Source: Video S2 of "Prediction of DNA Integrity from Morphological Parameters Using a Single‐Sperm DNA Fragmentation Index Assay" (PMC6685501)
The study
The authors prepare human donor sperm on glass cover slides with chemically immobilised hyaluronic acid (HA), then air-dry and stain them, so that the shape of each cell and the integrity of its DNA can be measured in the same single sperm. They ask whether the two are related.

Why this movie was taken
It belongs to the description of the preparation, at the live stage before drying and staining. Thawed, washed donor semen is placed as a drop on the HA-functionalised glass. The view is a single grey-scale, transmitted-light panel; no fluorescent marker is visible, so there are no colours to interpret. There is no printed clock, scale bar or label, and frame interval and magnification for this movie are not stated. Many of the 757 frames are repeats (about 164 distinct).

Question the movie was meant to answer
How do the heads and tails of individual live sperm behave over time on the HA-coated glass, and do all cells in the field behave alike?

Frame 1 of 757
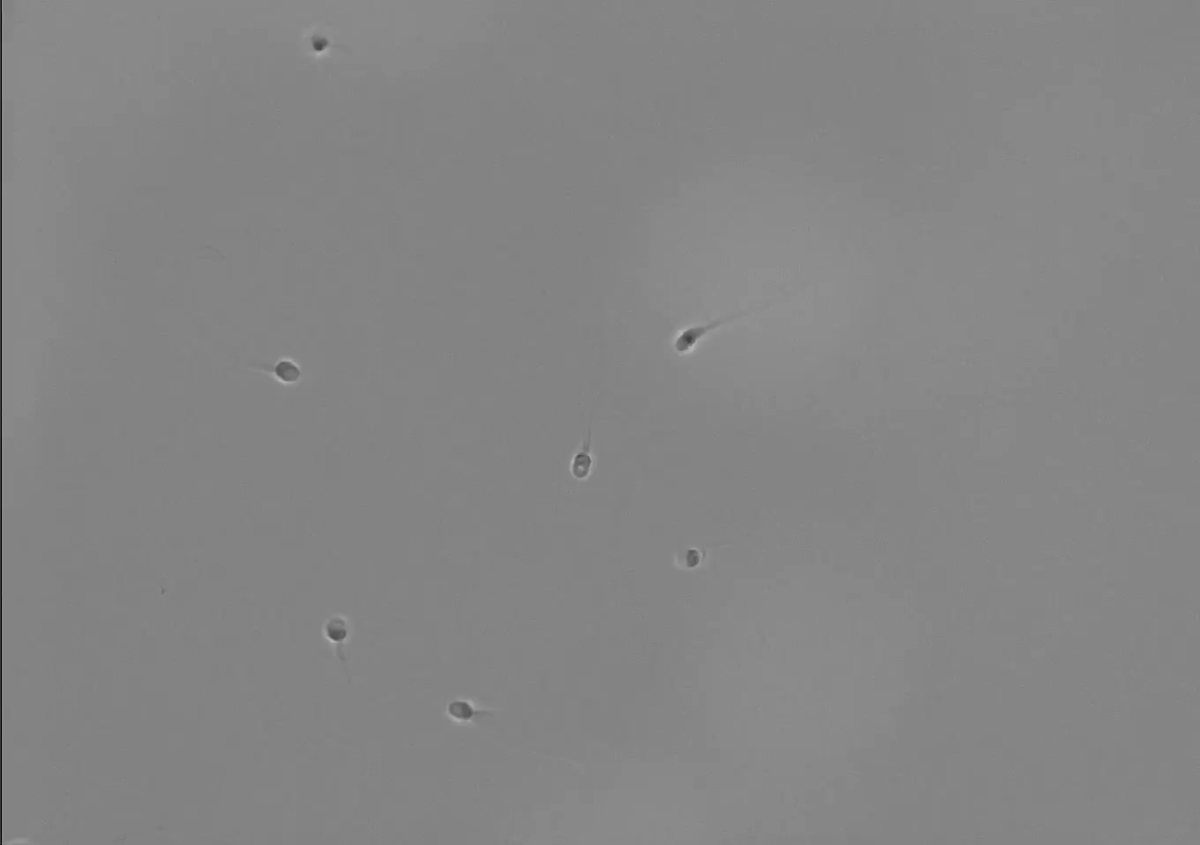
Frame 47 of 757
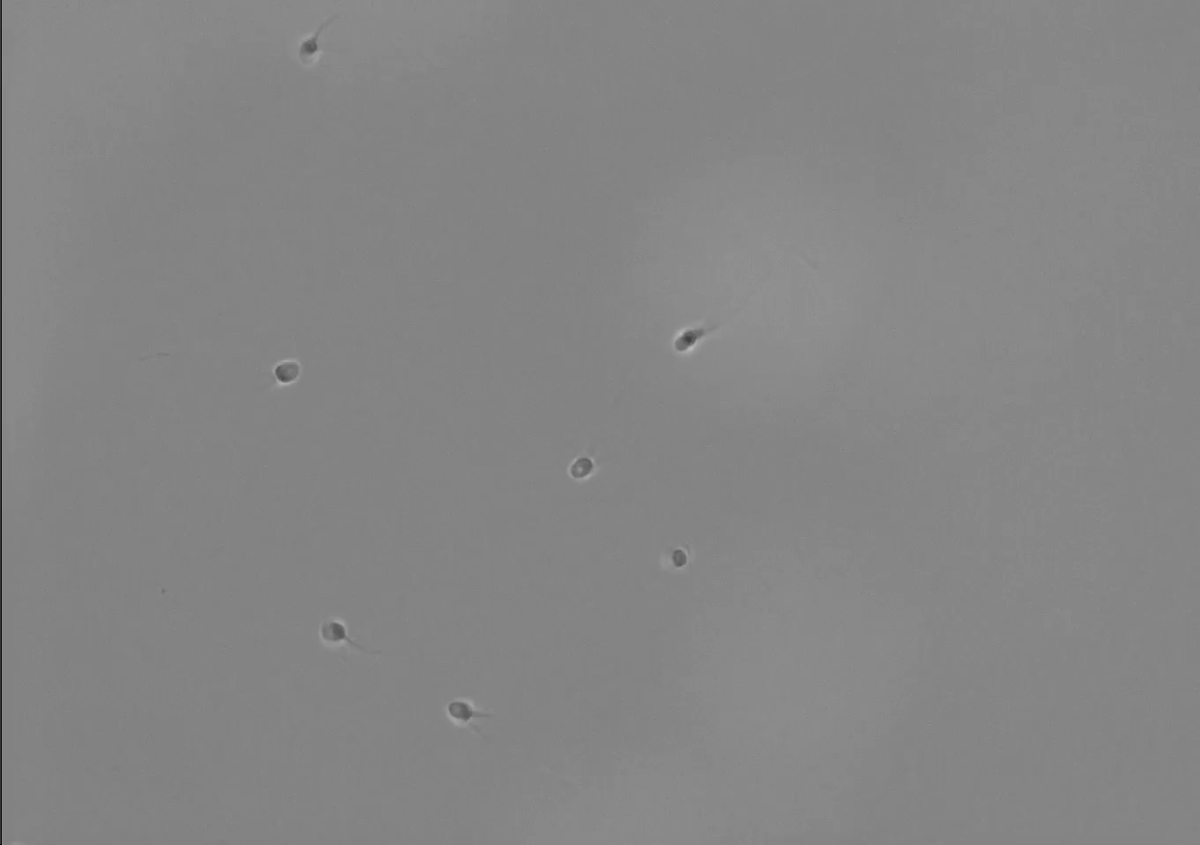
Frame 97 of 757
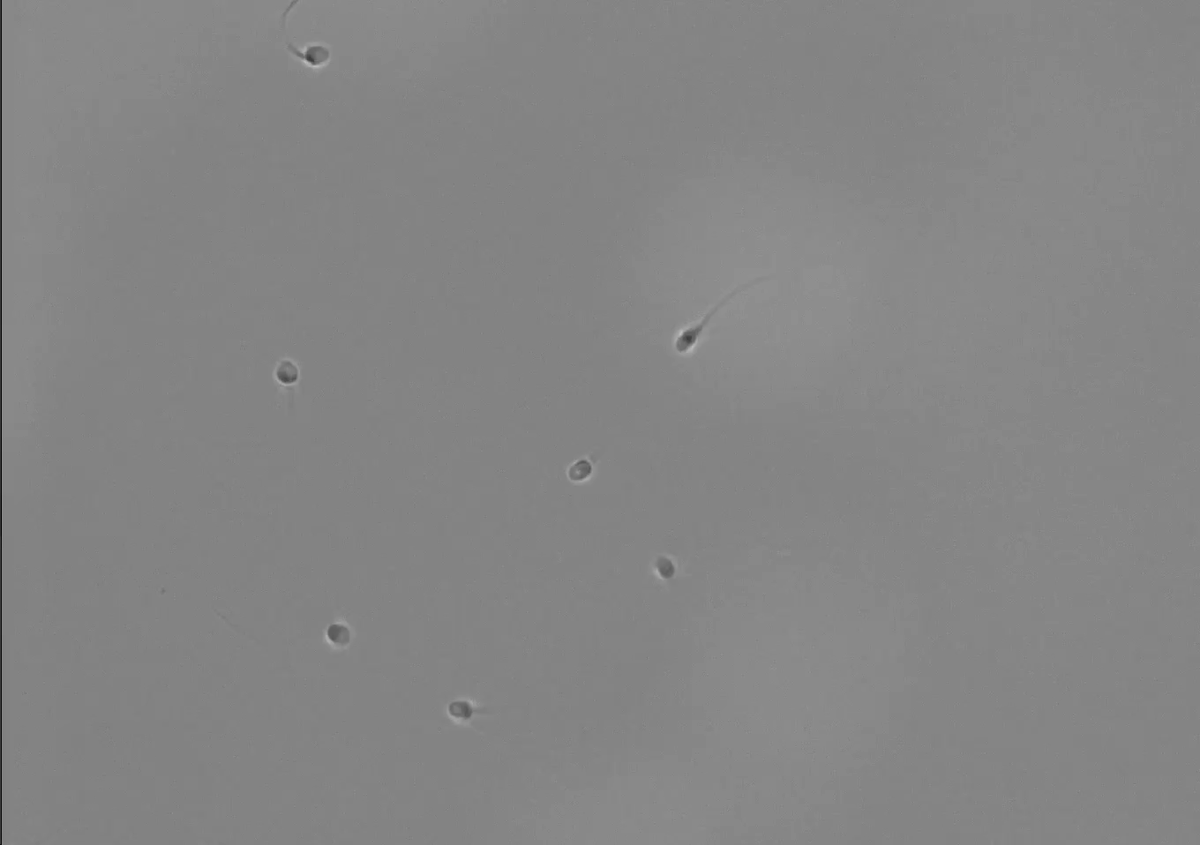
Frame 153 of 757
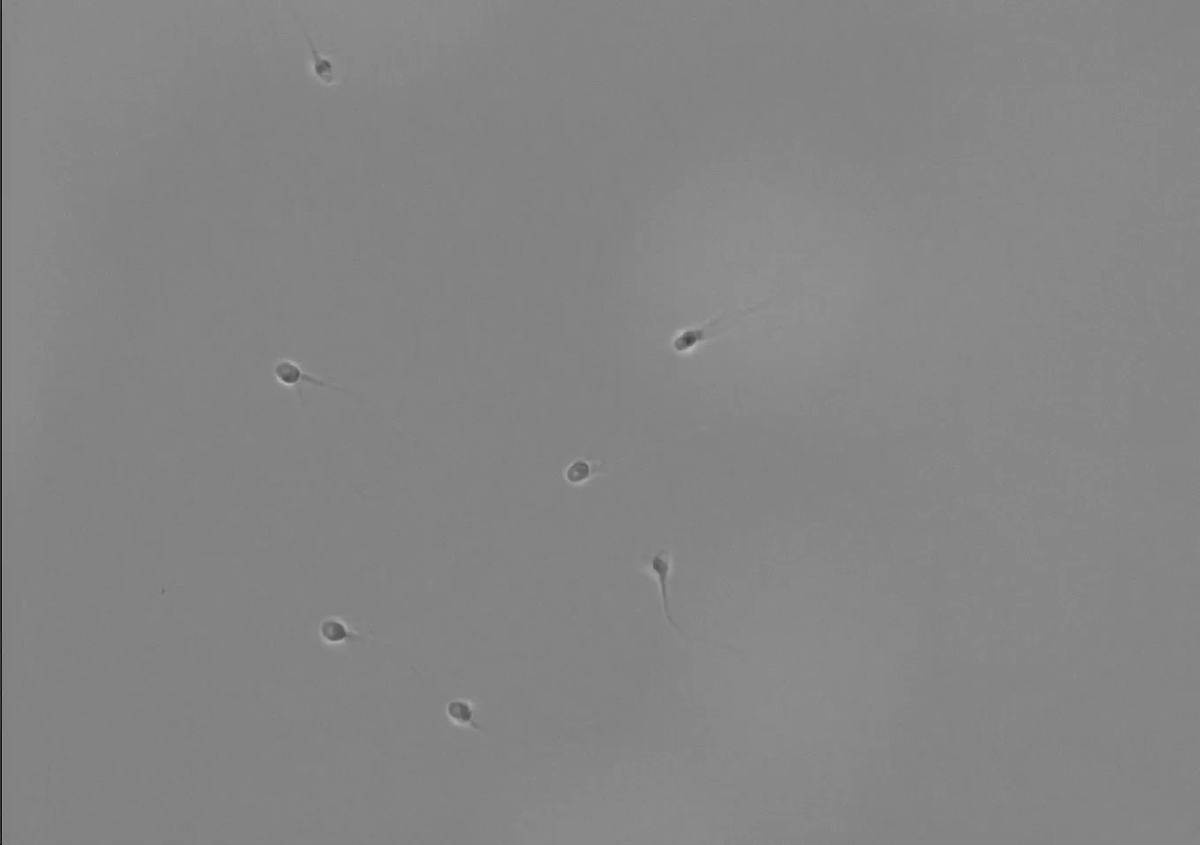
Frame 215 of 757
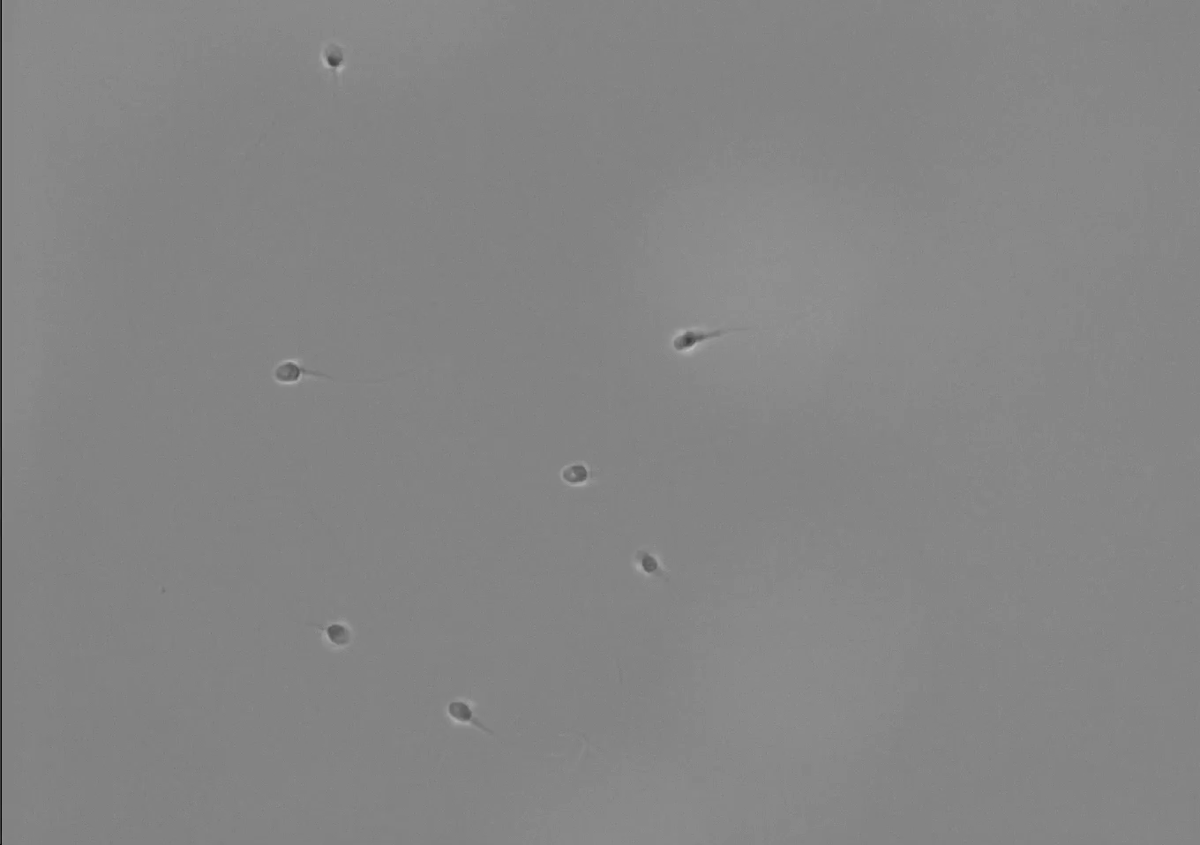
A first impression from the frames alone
The uppermost head traces about two closed loops with its tail pointing roughly inward, as if pivoting on a contact behind the head. Seen: the head moves top, left, bottom, right and back to the top twice, in a loop roughly one to one and a half head lengths across. It lies furthest left when the tail points right (65, 647), lowest when the tail points up (130, 367) and furthest right when the tail points left (427). So the tail tends to point across the loop rather than along the path. Inference: a cell swimming in a circle would keep its tail along the path, so this looks like turning about a fixed point at the neck or midpiece. That would replace the notes' slipping head contact with a fixed, off-centre tether. It also raises the question of whether HA or plain adhesion holds the neck, because HA binding in other work is through head-membrane proteins. Some phase lag, and different radii in the two loops, leave room for slip.

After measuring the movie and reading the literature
One sperm circles without a clear pivot point
One of seven human sperm tracked on hyaluronan-coated glass moved slowly about twice round a loop one head-length wide and then stalled, and no point on its own axis stayed still, unlike turning neighbours that pivot on the head.

The cause cannot be tested here: there is no uncoated control, no clock and no tail-independent head axis that works well for this cell. What follows concerns one of seven tracked sperm.

That sperm does circle. Its tail axis turns about 800 degrees in one sense while the neck-side dark spot runs round a loop of radius 11-13 pixels, about one head length across. Neighbouring bound cells move far less, so stage drift is not the cause. After about frame 600 it stalls, although the tail still moves.

The first reader proposed a fixed pivot behind the head. This would hold one point on the cell axis still. None is. With the tail as axis, the best on-axis point wanders 9-11 pixels, against 3-6 for a centre beside the cell, and the head moves mostly forward: 20 degrees off in loop 1 and 38 in loop 2. The tail is nearly tangential in loop 1 (78 degrees from inward) and halfway inward in loop 2 (44 degrees). Two turning neighbours pass the same test, pivoting on the head with only 1-2 pixels of scatter, and a synthetic neck pivot is recovered.

One measurement goes against me. A head axis taken from the halo puts the centre further back, 29 degrees from tailward in loop 2, with on-axis scatter of 8.1 against 6.1 pixels. That axis misses turns, so I trust it less, but a flexible leash or a drifting rear contact remains possible.

The cell moves about fifteen times slower than the one passing swimmer measured. My reading, at about even odds, is slow head-first creeping with a loose, slipping contact. Contact and slip are inferred.

The companion movie does not clearly repeat it. Of six well-fitted turning cells there, all six turn about a point on or at the edge of the head. One further cell loops widely but fits poorly; other large off-head values came from a clump and debris. I withdraw an earlier count that suggested repetition.

The source passages, Figures 1-2 and the supplement report no such motion. The nearest known result is a simulated 'rotator' at intermediate adhesion (PMC5134015). Head-tethered human sperm (PMC5680276) and loosely tethered mouse sperm (PMC4354980) are also known. What is left is a single human cell on HA glass: modest, and not evidence for a neck tether.

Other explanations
1. Compliant leash, with the cell pushing forward on it: about 27%. For: loop 2 geometry (44 deg, R2 0.92-0.95), small radius, slow speed, and the rearward centre from the halo axis. Against: loop 1 nearly tangential, changing radius; no strand visible.
2. Fixed neck or midpiece pivot (first reader): about 13%. For: halo-axis centre partly behind the head, 29 deg (14-42) in loop 2. Against: on-axis rms 8-11 px with either axis against 1-2 px for the control cells in the same movie. A pivot that itself drifts is not excluded.
3. Weak, unattached circling: about 7%. Against: very slow, and stalls while beating.
4. Drift or tracking artefact: about 3%. Repeated frames exist, but neighbours move only 1 x 3.6 and 5 x 8 px.

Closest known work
Nearest: PMC5134015 (passages opened). Simulated 'rotator': helical beater at intermediate bond strength whose head cycles over a small surface patch without total detachment; it notes mouse sperm tightly cycling before detaching. Same: small surface-confined head loop. Differs: a model; bond strength, flagellar waveform and head lifting were not measured here. Left as new: at most one measured human cell on HA glass.
PMC4354980 (passages opened): mouse sperm, circular swimming, tethered spinning, release from loose attachment. Differs: mouse, not HA.
PMC5680276 (passages opened): human sperm tethered by the head revolve at 0-0.5 Hz through a second-harmonic beat. Same as our left and low-left cells; differs from the top cell, which has no head pivot.
PMC3016298, PMC9599839 (abstract openings only): HA-bound sperm selection.

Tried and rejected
Withdrawn: my earlier count that 4 of 6 s001 cells show forward or sideways circling. Body-frame averages put all six centres on or at the edge of the head; lateral tail-frame values were partly bent necks, as at (485,775).
Halo-ellipse and halo-radius head axes: noisy for the top cell. Dropped six top-cell frames with wrong or faint tail directions (1, 19, 131, 179, 267, 613). Post-570 pivot fits: too little turning. A first multi-cell run failed through wrong start coordinates. 'Mid' and 'mobile' cells drift too far for a pivot; 'mobile' was lost after 28 frames. One near-stationary s001 object's turn changed sign on refitting; it proved to be a clump. Searches for neck tethering, on-the-spot circling and rotators returned nothing closer.

